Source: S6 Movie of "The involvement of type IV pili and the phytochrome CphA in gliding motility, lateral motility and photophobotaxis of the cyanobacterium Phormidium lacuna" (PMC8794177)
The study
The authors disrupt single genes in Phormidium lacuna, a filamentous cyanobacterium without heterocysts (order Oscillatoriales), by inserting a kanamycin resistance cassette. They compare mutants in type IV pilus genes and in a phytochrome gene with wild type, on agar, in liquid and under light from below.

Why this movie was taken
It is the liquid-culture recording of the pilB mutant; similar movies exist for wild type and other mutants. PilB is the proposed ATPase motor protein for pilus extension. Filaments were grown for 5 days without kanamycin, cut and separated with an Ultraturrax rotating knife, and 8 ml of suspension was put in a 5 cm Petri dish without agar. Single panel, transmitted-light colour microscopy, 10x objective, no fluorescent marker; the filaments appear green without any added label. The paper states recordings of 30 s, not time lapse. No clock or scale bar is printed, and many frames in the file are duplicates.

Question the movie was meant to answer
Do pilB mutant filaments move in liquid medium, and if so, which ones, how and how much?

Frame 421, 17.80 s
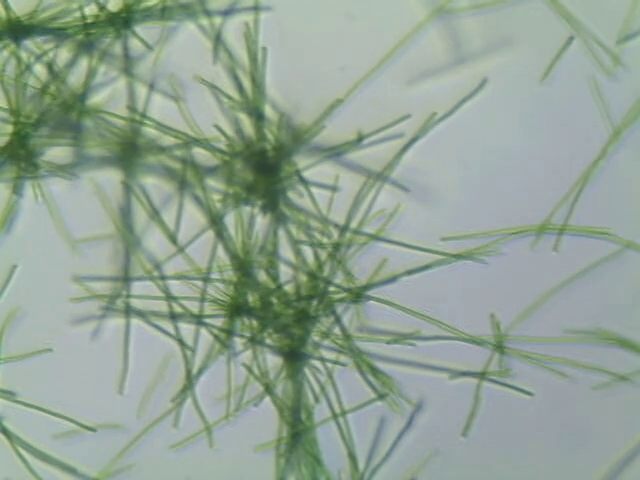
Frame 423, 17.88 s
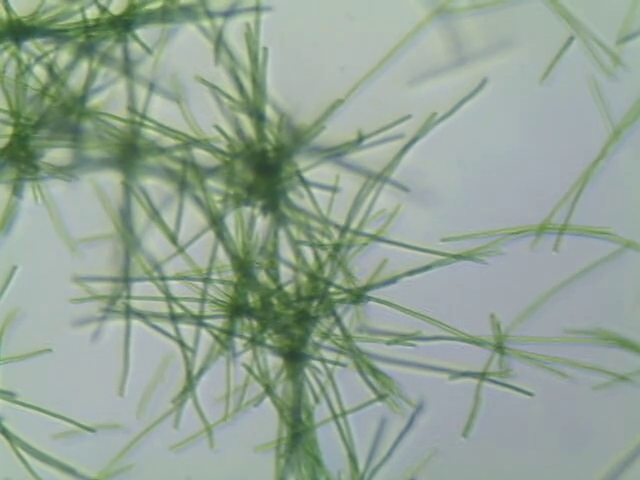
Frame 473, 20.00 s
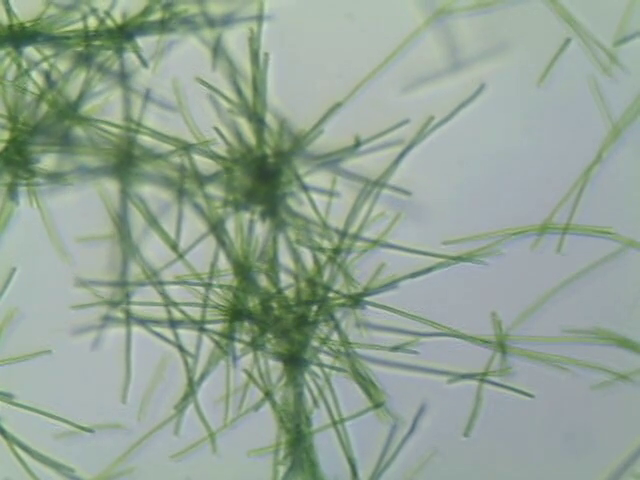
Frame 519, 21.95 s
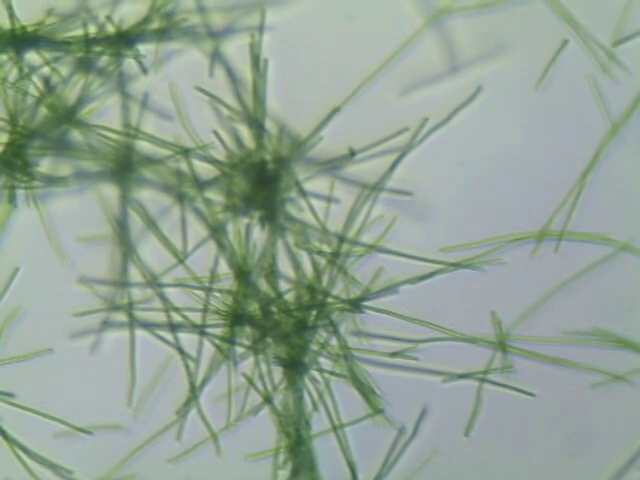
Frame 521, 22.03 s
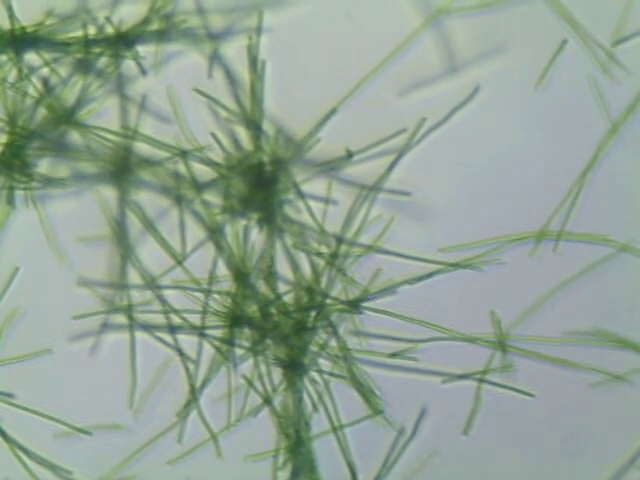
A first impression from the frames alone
The two network lurches could be gaps in the recording rather than mechanical jumps. Seen: at 17.88 s and 22.03 s the drifting parts of the network step together while still edge filaments stay put or nearly so. The notes used the still filaments to rule out a camera knock and favoured a flow pulse or tether release. A third cause was not tested. If about a second or more of video were missing, every part would jump in proportion to its own drift speed and still parts would not move. The many duplicated frames show the file's time base is irregular. This decides whether the network really passes on sudden forces, and whether 30 s of file equals 30 s of biology. That the steps are gaps is inference.

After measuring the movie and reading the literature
Network lurches look real, not long video gaps
In one recording, both sudden jumps of a tangle of cyanobacterial filaments are followed by unusually fast motion that dies away within about a second, so they are unlikely to be a second or more of missing video, although the loss of a few frames at each jump and an outside knock cannot be ruled out.

What could not be tested comes first: the original timestamps and half the frames were not available, and nothing here tests what causes the lurches.

The film shows green filaments in linked, slowly drifting clumps. Twice the clumps lurch. The first reader asked whether video is missing. If so, everything should jump in proportion to its own drift, and motion should then carry on as before.

Both lurches are real in the pixels, each inside one 0.085 s interval, with field medians of 0.77 and 1.84 px against an ordinary 0.19. They are not the keyframe spikes. Far-edge filaments barely move at the first, but the right edge shifts 0.7 px at the second.

The strongest test is what follows. Over the next four intervals the network keeps moving along the lurch at 0.31 and 0.76 px per interval. I cut 209 overlapping mock gaps of about 0.5 to 1.5 s from ordinary footage; none exceeded 0.24. So 2 of 2 lurches carry a tail that lost steady drift did not produce. The first also ignores its prior drift: agreement 0.08 with the same window, reached or undercut by 4 of 209 mock gaps.

Several results go the other way. The second lurch follows its prior drift about as well as mock gaps do, so its case rests on the tail. Steady points around it suggest 8.4 intervals in the network and 3.5 at the right; at the first, 12 points at the right suggest 1.4 but seven in the moving upper left suggest 10.9. A smaller third lurch at frame 695 runs against its drift, with 71% of left-side points reversed, yet its tail is ordinary. Both main lurches equal about three intervals of the motion just after, so up to about 0.2 s could be lost.

None of five sister films shows a whole-field lurch of this size. Regionally, only pilA1' has events of five or more blocks; pilN and pilT have none. With one film per strain this says nothing firm about genes.

The cause is inference. A slipping tether suits the fading with distance and the unseen matrix the authors describe; a fluid pulse or a touch remains possible. The paper reports motion through a network but no lurches in the passages read, and Fig 3, merging frames 10 s apart, could not show them. The nearest event opened is the pilus slingshot of single bacteria. The modest outcome: treat these lurches as mechanical, and trust the file clock there only to about 0.2 s.

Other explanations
As to timing:
1. Missing video of about a second or more as the main cause: 7%. For: step 2 resembles its earlier drift. Against: tails above all 209 mock gaps in 2 of 2; step 1 mismatch.
2. A few dropped frames (up to ~0.2 s) added to a real lurch: 30%, compatible with the main claim. For: both steps equal ~3 intervals of later motion; step 2 goes 2.80, 0.86, 1.26. Against: step 1 falls smoothly by halves and needs none.
3. Encoder keyframes: under 2%; they fall at 201, 401, 601 and carry little motion.
4. Rigid camera or stage jump: 2%; in step 1 the top right moves ~0.1 px while the left moves 1.8.
5. Focus change: under 3%; sharpness and background show no comparable jump.
As to cause, if real:
6. Fluid pulse or touch on the dish acting on floating parts: 35%. For: step 2 is broad and shifts the right edge 0.7 px; bottom-attached filaments would be held. Against: three lurches with different centres and directions, strong spatial fall-off. Not excluded.
7. Active jerk by filaments themselves, or an unseen contact outside the field: 15%, untested.

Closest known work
Nearest for the system: PMC8794177 (source, opened): same movie, lateral motion and network-borne force; no sudden steps or timing check in passages read. Nearest for the kind of event: PMC4263163 (passages opened): type IV pili of P. aeruginosa give slow pulls and slingshots about 20 times faster; same idea of sudden fast motion, but single cells on a surface, not a network in liquid. PMC4284469 (passages opened): Phormidium bundles and meshworks; no lurches in passages read. PMC4561352 (passages opened): filaments re-aggregate within minutes; no sub-second steps in passages read. PMC11178357 (search result only): gliding forces from self-buckling. Left as new: only that sudden lurches with fading tails occur in one pilB network movie.

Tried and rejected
Frame differencing alone (confounded by keyframes). Alternating mean brightness as a hidden clock: unbroken across both steps, but may be encoder structure, so not used. Drift proportionality for step 2: not decisive. After/before ratio of median speed: events 1.8, 2.9, 1.1 against a 95th percentile of 1.6 and maximum of 4.0, so neither step is the most extreme by it and it misses the third; ratio of projected tail to prior drift likewise unstable when drift is near zero (mock maximum 319). Single-block hits in sisters, some implausible (up to 8.7 px), were not counted as lurches.

